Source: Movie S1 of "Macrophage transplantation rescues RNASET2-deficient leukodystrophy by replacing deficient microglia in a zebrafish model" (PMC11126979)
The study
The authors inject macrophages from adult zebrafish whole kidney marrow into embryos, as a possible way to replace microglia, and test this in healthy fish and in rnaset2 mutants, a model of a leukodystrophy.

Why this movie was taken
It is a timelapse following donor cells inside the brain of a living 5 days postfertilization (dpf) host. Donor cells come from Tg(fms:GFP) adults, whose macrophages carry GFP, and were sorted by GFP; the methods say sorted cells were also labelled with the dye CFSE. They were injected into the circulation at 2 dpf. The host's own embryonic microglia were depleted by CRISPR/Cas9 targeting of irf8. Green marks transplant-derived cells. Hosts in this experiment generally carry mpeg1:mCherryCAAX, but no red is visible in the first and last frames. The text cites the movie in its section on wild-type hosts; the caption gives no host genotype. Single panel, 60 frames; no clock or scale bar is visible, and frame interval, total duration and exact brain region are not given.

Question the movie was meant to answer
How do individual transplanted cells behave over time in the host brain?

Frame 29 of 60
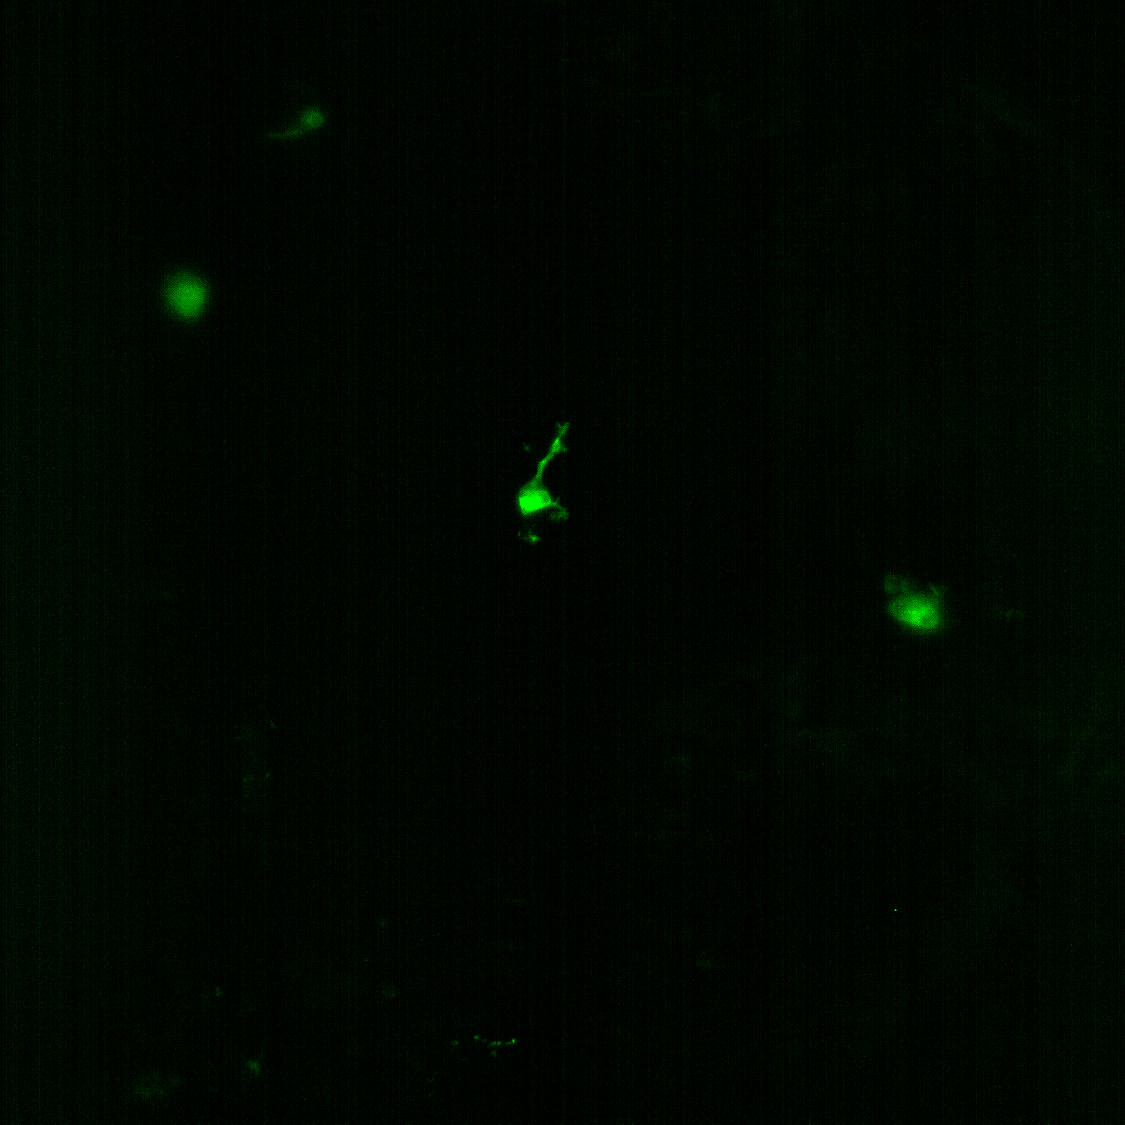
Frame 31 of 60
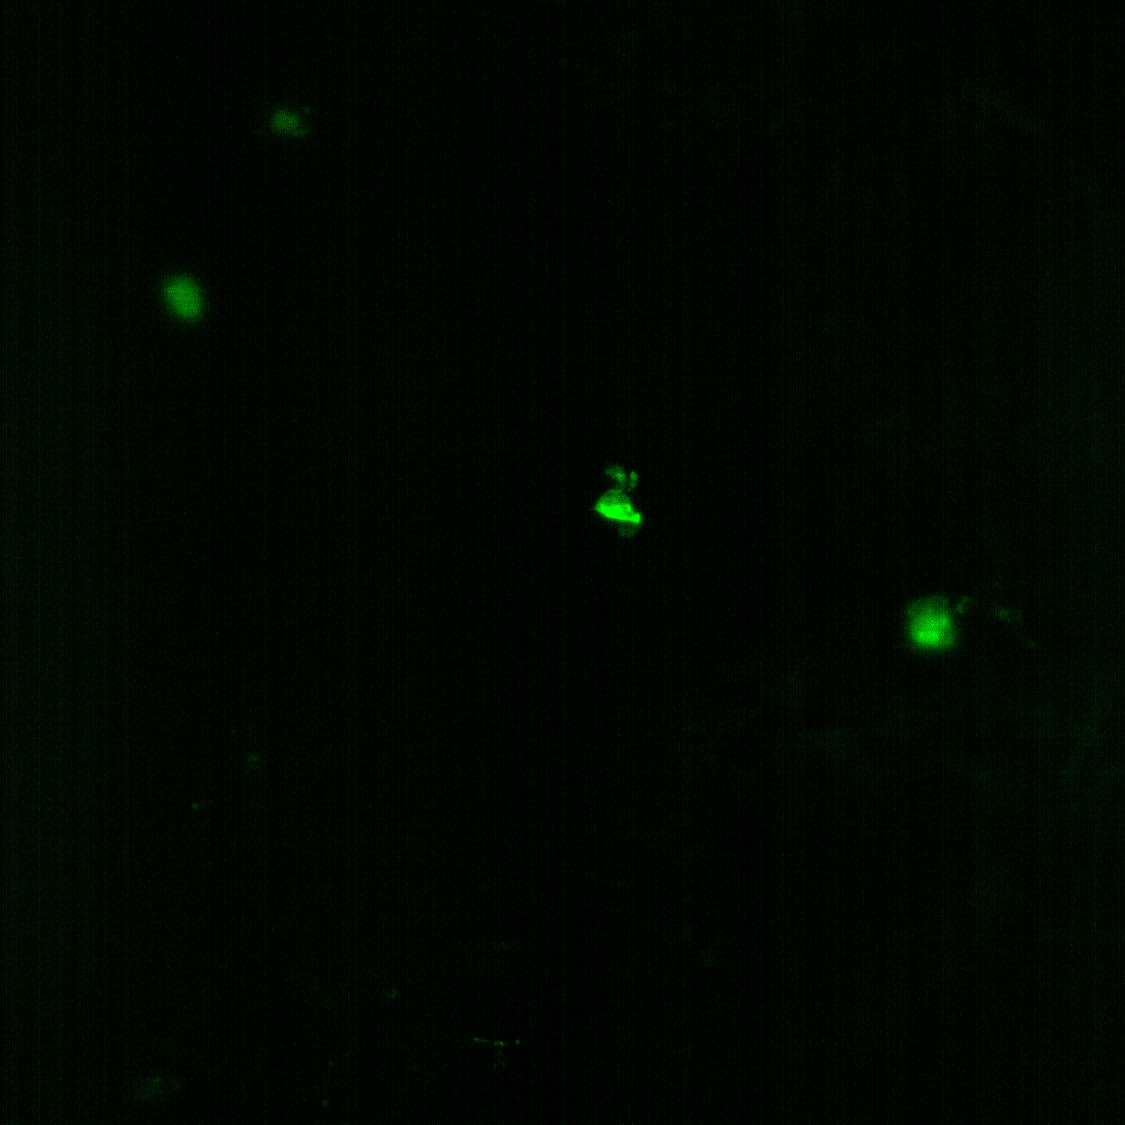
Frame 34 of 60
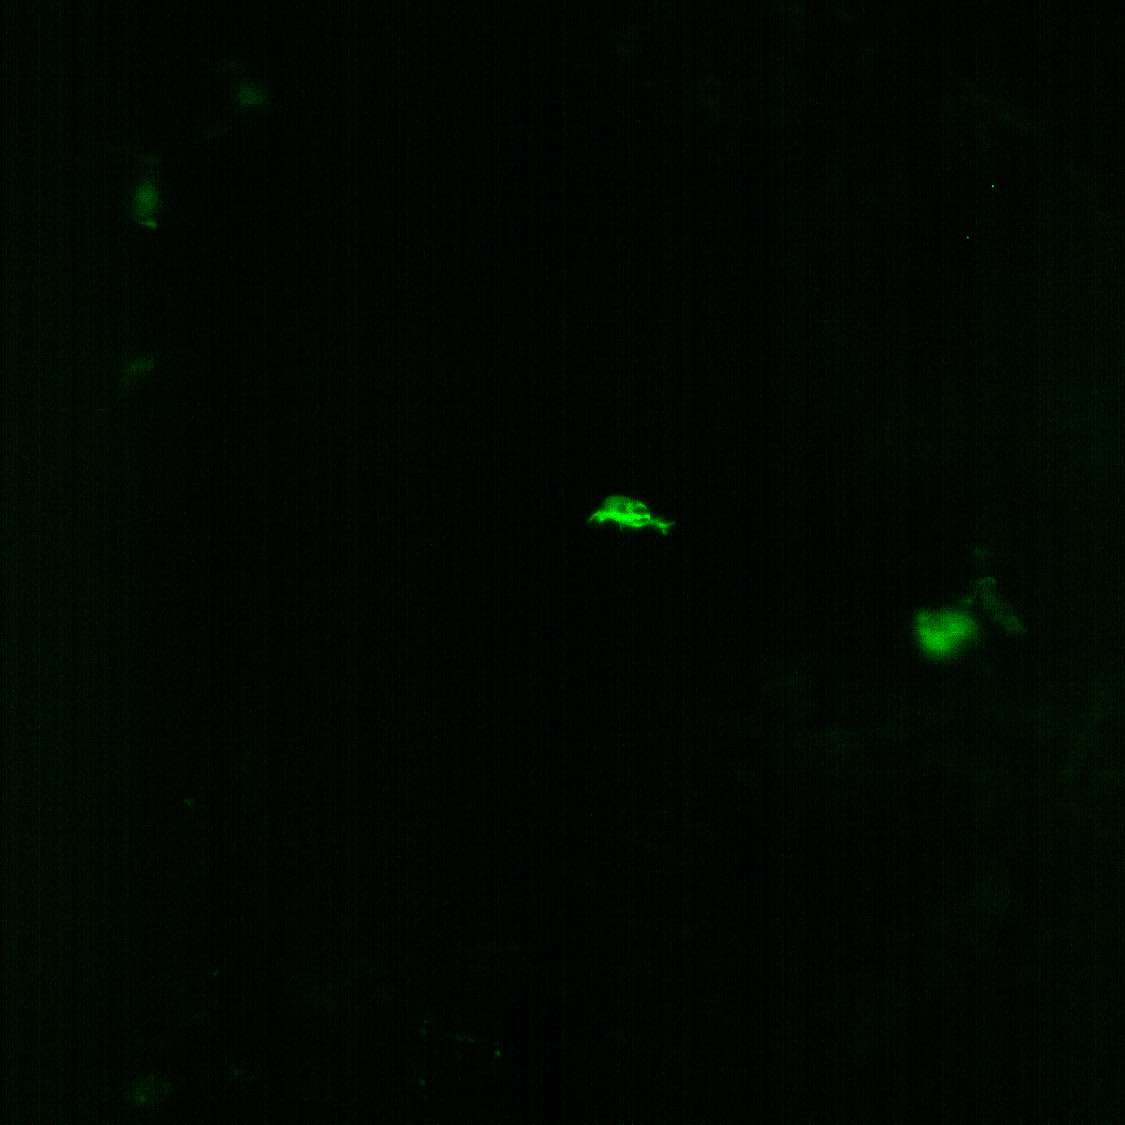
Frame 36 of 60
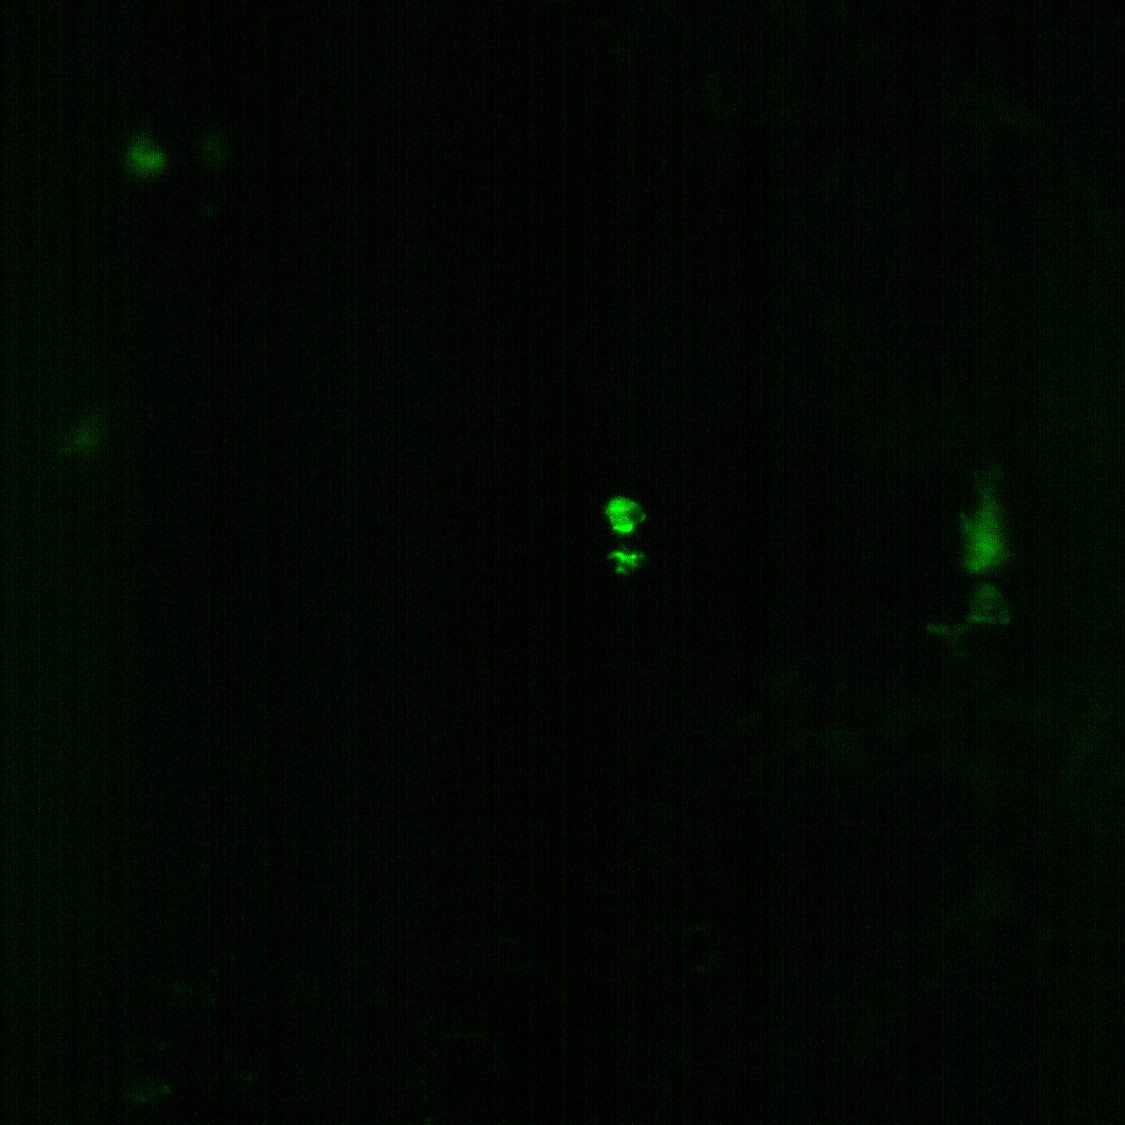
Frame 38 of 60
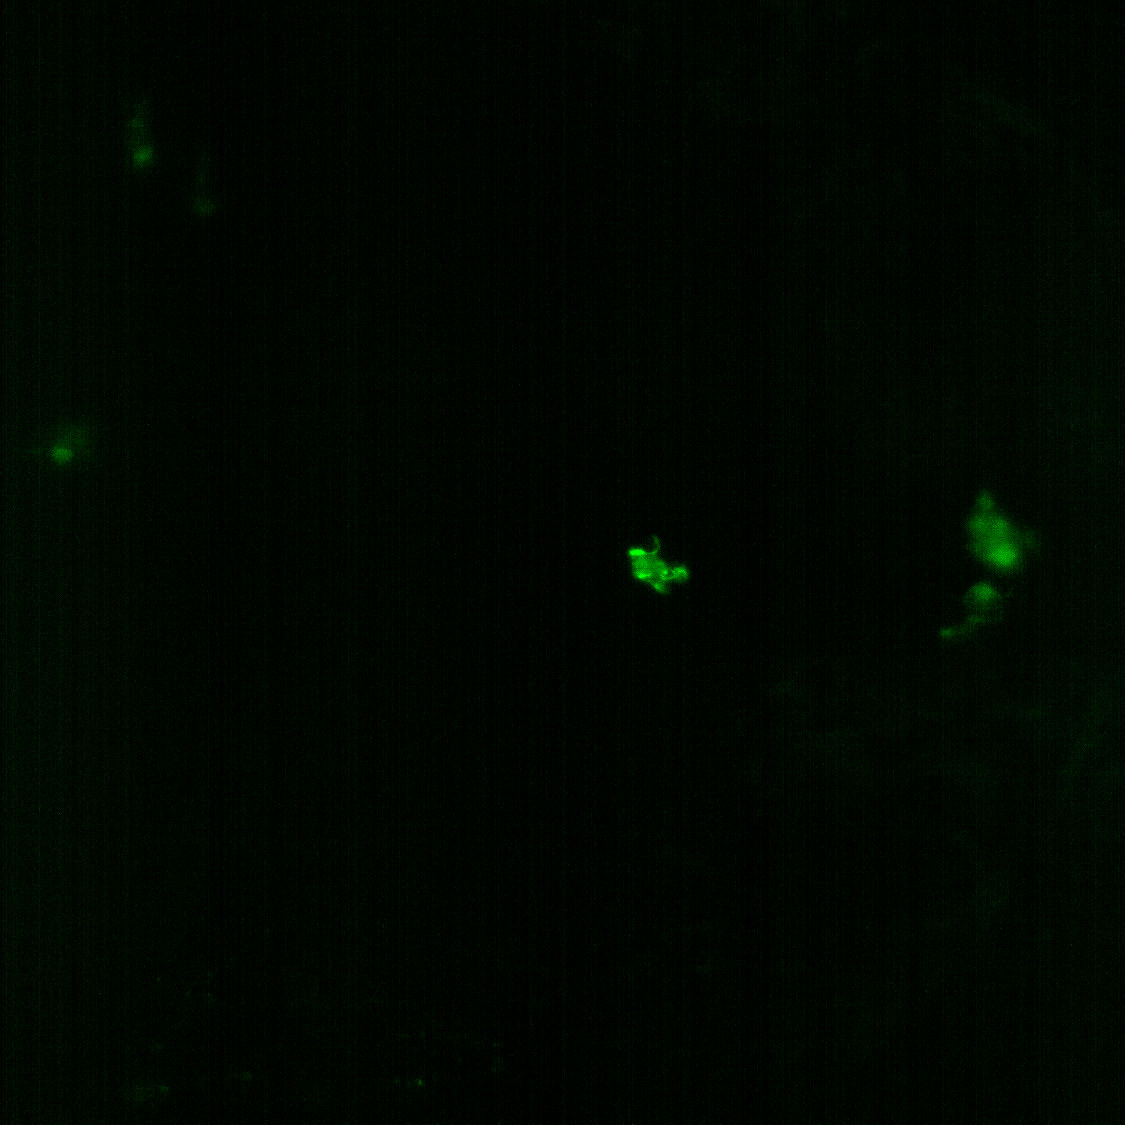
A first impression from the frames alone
A rounded donor cell gives two similar bodies that run apart in nearly opposite directions. Seen: the tapering cell drops its extension and stays rounded from frame 29. Two adjacent, near-equal bodies lie in its place by frame 33. By frame 34 they are several body widths apart along the line that joined them, and they keep diverging until frames 41-45. Established: larval microglia proliferate, and cells round up for mitosis. Inference: an adult-marrow-derived cell may divide in the emptied brain, and its daughters disperse persistently, which would spread the graft as well as enlarge it. This is among the longest sustained travel in the movie. The signal fell before the split and the two bodies carried less than the parent, so a depth change, or two overlapping cells separating, remains possible.

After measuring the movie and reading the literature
One transplanted macrophage divides; its daughters travel far
In the one event seen, a transplanted macrophage in a zebrafish brain rounds up and very probably divides, as its authors already report such cells can, and its two daughters then travel further than the movie's other tracked cells, though not in specially opposed directions.

This rests on one event in one movie with no nuclear marker, z-stack, time scale or second movie, so the decisive tests of division cannot be run. Two tests that could be run went against the dispersal reading: the sisters' headings are not unusually opposed, and their paths are no straighter than the parent's best earlier stretch.

What is seen: a tapering, mobile donor-derived cell becomes still and round over frames 29-32, and in frame 33 two similar bodies, 41 px apart with a dark gap, lie in its place. The round body has one intensity peak and solidity near 0.97; the two bodies hold about 40% and 60% of the signal. Frames 9-25 show one cell changing shape, with no second cell arriving. Both bodies then extend processes and move. This is what cell division looks like; I put it at about 88%.

The division is not a discovery. The movie's caption and the Results say transplanted cells can divide in the microglia-depleted brain. The paper says nothing about how daughters move, in the text searched or in Figs 1-3 and SI pages 3, 6 and 7.

Both daughters did travel far: 275 and 198 px net over nine steps. None of 164 overlapping nine-step windows from the top, centre, right and parent tracks reaches 198 px; the largest is 159. The same holds at three, five and seven steps. But the neighbours' largest moves also begin at about frames 28-34, so the run falls in a livelier spell of the movie, and the parent was already mobile before it rounded.

The direction claim is narrower than first written. The sisters leave oppositely at the split, but their headings differ by 125 degrees over three steps, matched or exceeded in 12 of 39 readings from other cell pairs, and by 105 degrees over nine, matched in 5 of 15. In frames 40-42 both move left.

The dimming before the split is real. Combined daughter signal falls to about 56k, then recovers to about 114k, against a parent maximum of 167k; a depth change is the likely reason (inference).

The nearest paper I opened, PMC8341987, already describes microglia dividing and migrating apart in a depleted mouse cortex; a post-division run is established in embryonic skin (PMC10553821). What remains is one measured example, in a transplanted zebrafish macrophage, of two daughters going far. Why they do so, and whether it spreads the graft, is untested.

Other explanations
1. Two overlapping cells separate (about 8%). For: flat or projected view, no nuclei; parent signal rises from 45k to 113k at f12-13; it also dims before the split. Against: f9-25 show one body changing shape and no second cell arriving; one peak at f29-32; rounding and arrest come directly before. At the right-hand cell, by contrast, the second body is visible separately beforehand (f31-34).
2. Fragmentation or death (about 3%). Against: both bodies stay compact, extend processes and travel.
3. Apparent split from depth or focus change (about 1%). It can explain the fading and partial recovery, not two moving bodies.
4. For the dispersal: ordinary migration, or a field-wide spell of movement, rather than a post-division behaviour (about 85%). For: the parent moved 63 px in one step before dividing and as straight; the top and right cells also moved most from about f28-34; headings not unusually opposed. Against: neither sister's distance was matched in any control window.
5. Stage drift: rejected, other cells do not share the steps.

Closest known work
Nearest: PMC8341987 (eLife 2021, opened). Mouse cortical microglia repopulating after depletion form a doublet, divide and 'migrate apart'. Same: division then separation in a depleted brain. Differs: resident mouse cells with elongated somata, imaged every 4 h or daily, newborn somas mostly moving no more than 10-20 um.
PMC11126979 (source, opened): same movie; states division, not where daughters go.
PMC10553821 (opened): newly divided embryonic skin mesenchymal cells jump apart and migrate fast for about 3 h. Differs: tissue, cell type, many divisions with non-dividing controls.
PMC6284018 (opened): marrow-derived macrophages engrafted in mouse brain expand as local clones; fixed tissue.
PMC11524473 (opened): zebrafish embryonic microglia; division mentioned, no sister tracking in passages read.
Left as new: one measured example, in a transplanted zebrafish macrophage, of two daughters travelling far.

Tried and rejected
Opposed headings tested against pairs of other cells: not unusual (12 of 39; 5 of 15). Special straightness: rejected, parent reaches 0.97. Sustained opposition: fails after about f37. Second cell merging beforehand: none seen. Right-hand pair as a second division: rejected, the faint body was already separate. Drift: rejected. Duplicated frames: none. Limits: comparison tracks use nearest-neighbour linking and may swap cells (top f35-37, right f34-36), which affects their distances and headings; they are few and overlapping. Frame-33 daughter positions were hand-set in checks and replaced by measured ones in a check. Ten literature searches found no tracking of transplanted zebrafish macrophage sisters.

